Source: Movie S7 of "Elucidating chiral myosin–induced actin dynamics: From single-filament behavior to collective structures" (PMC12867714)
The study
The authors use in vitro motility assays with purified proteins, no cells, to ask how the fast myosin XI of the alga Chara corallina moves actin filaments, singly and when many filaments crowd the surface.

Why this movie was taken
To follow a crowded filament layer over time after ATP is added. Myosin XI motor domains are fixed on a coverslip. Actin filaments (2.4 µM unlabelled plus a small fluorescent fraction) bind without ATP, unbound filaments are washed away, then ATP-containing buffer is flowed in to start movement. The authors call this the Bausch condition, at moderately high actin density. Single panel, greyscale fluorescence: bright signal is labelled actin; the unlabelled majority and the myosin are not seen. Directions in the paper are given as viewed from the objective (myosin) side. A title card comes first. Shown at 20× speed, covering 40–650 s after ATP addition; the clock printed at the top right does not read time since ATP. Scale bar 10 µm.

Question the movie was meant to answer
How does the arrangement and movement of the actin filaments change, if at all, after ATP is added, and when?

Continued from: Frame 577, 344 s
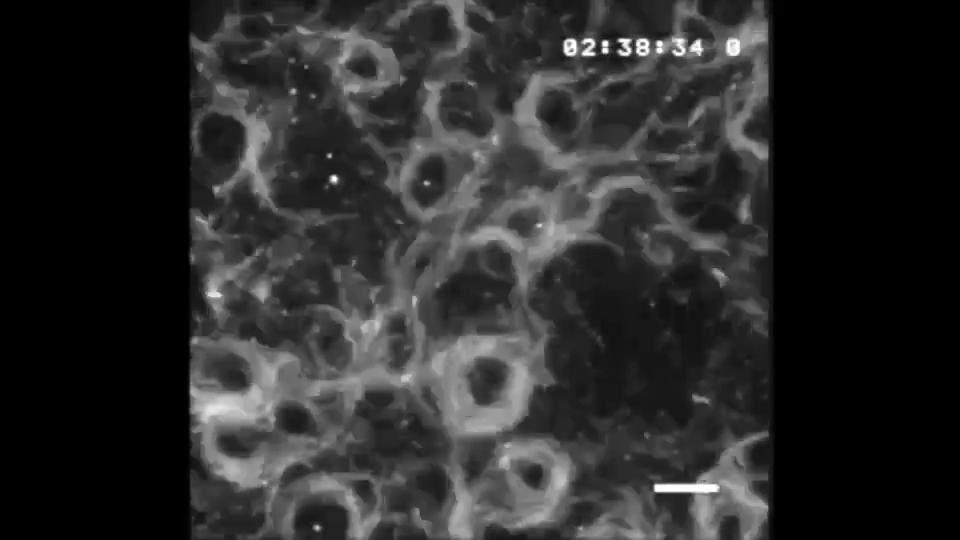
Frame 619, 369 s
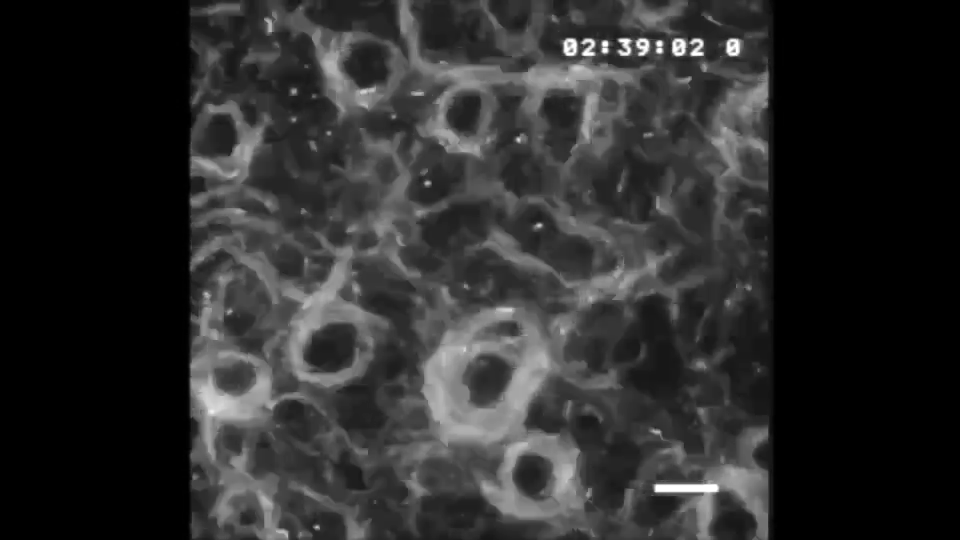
The layer still trades streams for rings, and the central ring is gaining actin while its surroundings are rebuilt. Over 28 s on the clock, its envelope widens from about 15 to 20 µm around the same hole, and a small second opening appears within its upper rim by the end. It has probably recruited filaments from nearby loops and streams. Its rim now turns clearly clockwise as displayed, at about 2 µm/s, or roughly one lap in 20 s, so it grows while it rotates.

To its left, a ring closes within about 9 s where the diagonal stream ends, then clears its centre. The stream itself breaks up by about 24 s, leaving only a short tail on that ring, so filaments may have wound in from it. The speck-centred ring widens, becomes angular and is lost in the last 4 s; the smaller ring at the other speck also disappears. Any local preference therefore does not secure a ring.

Filaments also re-enter the actin-poor area, so that surface had not permanently lost its ability to carry actin.

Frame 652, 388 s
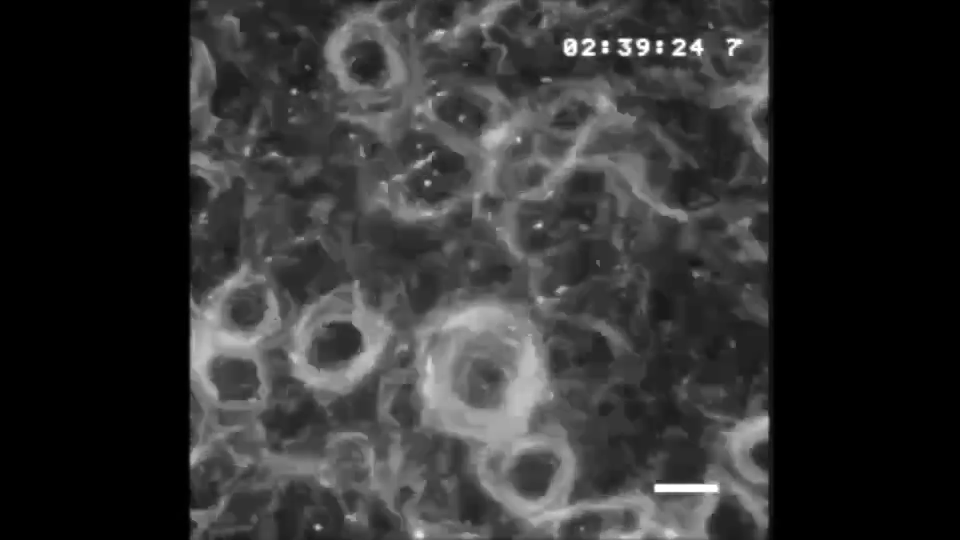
The layer is feeding its established rings while weaker ones nearby come apart. Over about 23 s on the clock, a stream joins the central ring's upper right flank within 4 s and lengthens toward the field edge. It then disappears from its far end inward and is nearly gone by about 19 s. The ring meanwhile loses its second opening, becomes rounder and gains nested arcs that encroach on its hole, so it probably wound in the stream as the supply ran out. Inflow along that flank would join a clockwise ring without reversing, and clockwise is how this ring turned in the preceding interval; filaments leaving would need the opposite sense. The rim itself is too disturbed here to read, but the ring to its left, with nested closed walls, also turns clockwise as displayed.

At the left edge, a new ring closes above an existing one by about 11 s, and both persist with touching rims. The ring between them and the central one also holds. Near the top, two neighbouring rings become distorted and tangle into branching streams, while another nearby stays closed. Ring loss therefore appears local, not a general failure of the motors.

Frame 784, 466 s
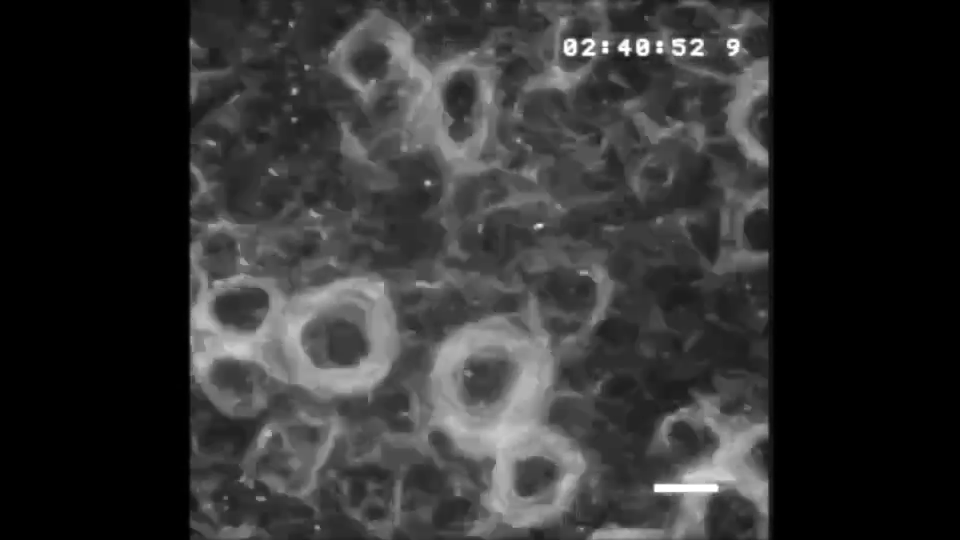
The actin layer has entered a more persistent phase: over 88 s on the clock, a core group of five lower rings holds together while the streams around it are rebuilt. The central ring, the ring below it, the paired rings at the left edge and their larger neighbour all stay near their original positions. That neighbour widens from about 15 to 18 µm and thickens its rim, probably by recruiting filaments. The three largest core rings all turn clockwise as displayed, at roughly 2–3 µm/s. That is about one lap in 15–20 s, so the widening ring made only five or six laps here, and sustained turning must hold it in place. The smaller left-edge pair gives no clear direction.

Near the top, tangled filaments form a new ring within about 14 s. It survives distortion, while the older ring beside it loosens and then re-closes; both also turn clockwise. Below the left cluster, a stream reaches the central pair by about 30 s, then disappears. The central ring becomes pear-shaped toward its lower partner, then rounds again with a clearer hole, so the pair may exchange filaments. Smaller rings to its upper right still open or vanish.

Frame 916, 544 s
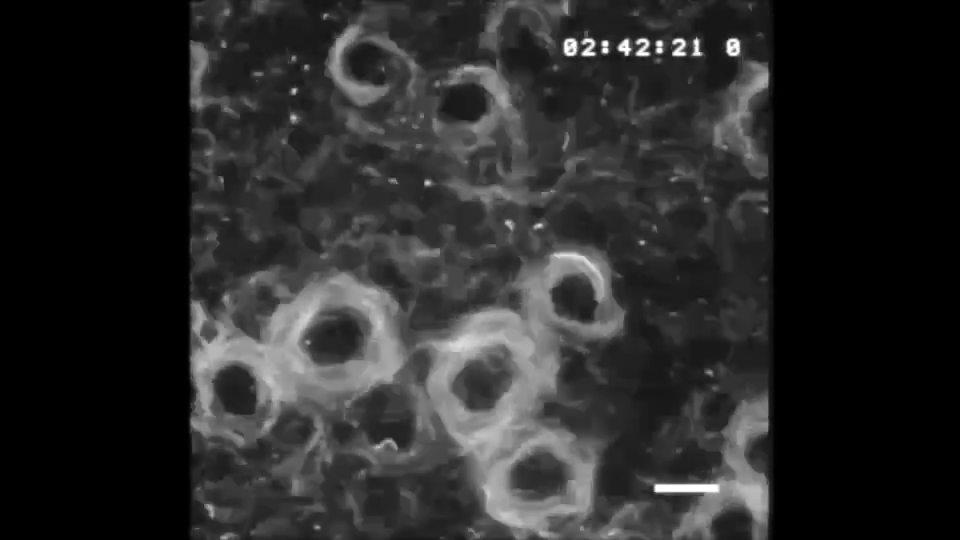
The actin layer now has a stable set of large rings, with turnover mostly confined to smaller rings and the network between them. Over 88 s on the clock, the central ring, its lower partner and the large left ring keep their places and all turn clockwise as displayed, so turning filaments probably still balance or outnumber escapees. The core five do lose one member: the upper left-edge ring becomes irregular by about 43 s and is gone by 59 s. The ring below it rounds and thickens, perhaps taking in some of those filaments.

Above the central ring, a hooked stream closes within about 13 s, clears its hole and persists. At the end, one bright filament can be followed along its rim: it glides clockwise through nearly half a turn in about 7 s. A single filament therefore travels round the ring, which pattern drift alone could not show. A small ring left of the central one lasts only about 30–45 s. Both top rings hold until the left one opens into a spiral at the end.

To the right, a broad actin-poor area develops through recruitment, detachment or both. A sudden fall in overall haze about 15 s in is an imaging change, so actin loss cannot be judged across it.

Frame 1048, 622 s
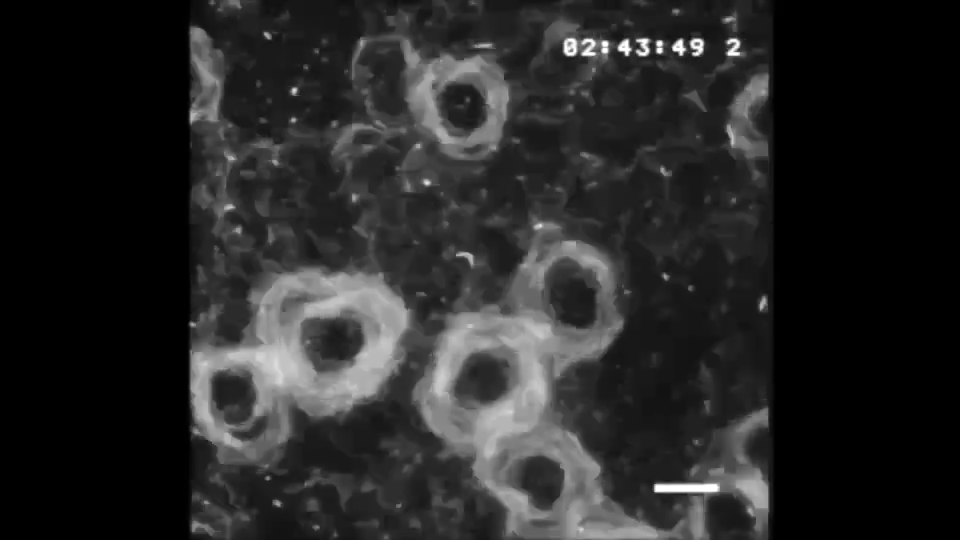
The actin layer has now settled into large, isolated rings that outlast the network from which they formed. Over 88 s on the clock, the central ring, its lower and upper neighbours and the left pair all keep their places. The large left ring broadens from about 20 to 24 µm while its hole stays about 9 µm wide, so filaments probably join on its outside. The surrounding network thins to scattered short filaments, consistent with recruitment, though detachment could contribute and a decline in haze exaggerates the change.

The left pair separates by about 13 s, then meets again along a dense border by 42 s without merging. Both members turn clockwise as displayed, so their filaments run in opposite directions where the rims touch, which may be why they keep separate circuits. At the top, the spiral re-closes within 13 s, then opens by about 72 s and fades to a thin outline as its neighbour thickens, perhaps by capturing its filaments.

The bright filament on the upper ring continues clockwise, and another in the lower ring travels just over half a lap clockwise in about 8 s, near 2.8 µm/s. The central, upper, lower and top rings share this sense, so one handedness now applies across the field.

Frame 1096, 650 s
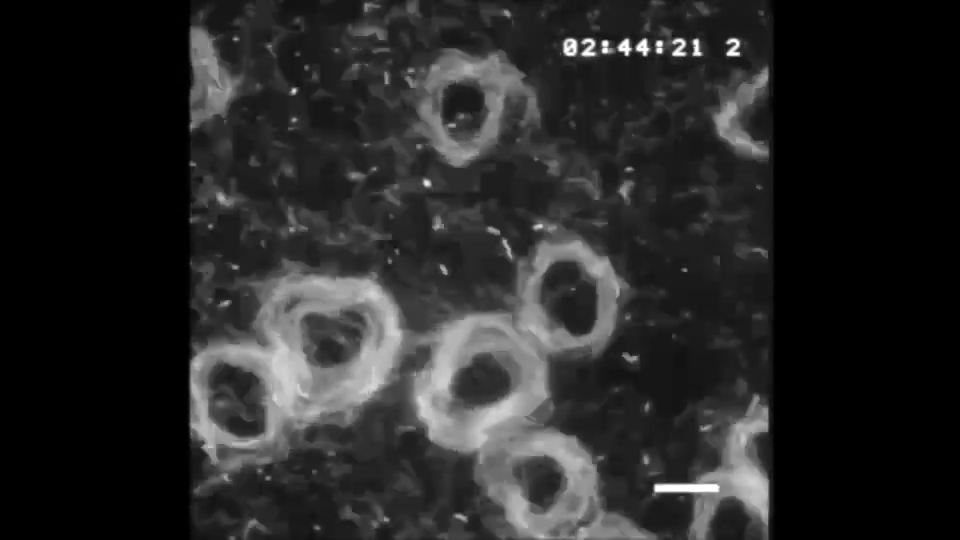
The actin layer stays in its end state: six large rings hold their places for another 32 s on the clock, and no new stream network forms; only a thin, brief loop appears in the angle between the central, upper and lower rings. The outline at the top is gone within about 5 s. The ring beside it does not thicken as a result, which weakens my earlier idea that it captured those filaments. The large left ring has stopped widening, so joining and loss are probably near balance now that free actin is sparse. Its rim separates into nested arcs, and its border with its left partner brightens at about 21 s without merging. The ring below the central one rounds up as its tail thins.

The layer is still being driven: all six rings turn clockwise as displayed, with rim texture moving at about 2.5 µm/s, and isolated filaments, some hooked, change position between frames. That is close to the 3 µm/s of single filaments in the study's sparse assay, so crowding into rings barely slows gliding. Overall, initially aligned streams gave way to unstable rings about 1–2 minutes after ATP, then to lasting isolated rings after several minutes, and those rings share one handedness.

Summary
Fixed CcXI motors use ATP to push actin filaments. Crowding forces collisions, which probably align filaments and pass them between streams and rings. Times here follow the clock, taking the first actin image as 40 s after ATP; the labels run late early on because they count title frames.

At about 40 s the actin layer already formed wavy streams sharing one axis, perhaps partly set by flow, with no net drift one way along it. By about 85 s these had broken into curved streams around actin-poor spaces, and by about 100 s distinct rings were closing. Until roughly 350 s the layer was in turnover: streams curled into rings, while rings opened, merged into streams or re-formed. From then to about 440 s a core of lower rings held its places. By about 620 s the network had thinned to scattered filaments, and at 650 s six large rings remained, plus partial rings at the field edges. Recruitment probably fed them, though detachment may also have cleared the surface, and changes in haze make actin loss hard to judge.

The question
The movie answers the question for arrangement and, for the rings, for movement. Aligned streams (label 112 s, about 40 s after ATP) became a curved network, then closed rings (labels 151–181 s, about 85–120 s). Unstable rings and streams exchanged actin for minutes (labels 266 and 369 s, about 215 and 330 s). Large, lasting, isolated rings dominated by labels 622–650 s, about 620–650 s after ATP.

The rings rotate clockwise as displayed. The central ring shows a modest clockwise drift from about 100–120 s, which is strong from about 300 s; at the end all six rings turn clockwise at about 2.5 µm/s. Single bright filaments confirm it: one in the upper and one in the lower ring each covered more than half a lap clockwise in under 10 s (labels about 540–550 and 590 s). In the study's sparse recording (Movie S1) single filaments glide at about 3 µm/s and most curve clockwise, and rings in Movie S2 also turn clockwise. This links ring handedness to single-filament turning but does not prove the cause. A minority of opposite movers cannot be excluded. Flow within streams is poorly resolved, the rigor state and first 40 s are missing, and one field shows no replication.

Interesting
1. Rings may have a preferred minimum hole size. Late holes are about 7–11 µm wide despite differing rim thickness, and the left ring broadened outward around a steady hole. Single filaments in Movie S1 turn with a typical radius near 3 µm, a circle about 6 µm across, so path curvature could set this limit. Confidence is moderate for the pattern and low for the cause. Compare single-filament curvature with hole size across motor densities and filament lengths.

2. Touching rings stay separate. The left pair met, parted and met again without merging. Both turn clockwise, so filaments oppose each other at their border, which may block fusion; the authors report that a filament meeting a ring against its rotation is repelled (Movie S13 caption). Confidence is high for separation and shared rotation, moderate for the mechanism. Follow labelled filaments at the border at high frame rate.

3. Rings last longer as streams disappear. Isolation may spare them from disruptive collisions, or larger rings may simply retain filaments better. Surface pinning could also hold them in place, though the rims keep rotating. Confidence is moderate for the association. Add filaments to mature rings, vary the surface and bleach rim segments to measure exchange.

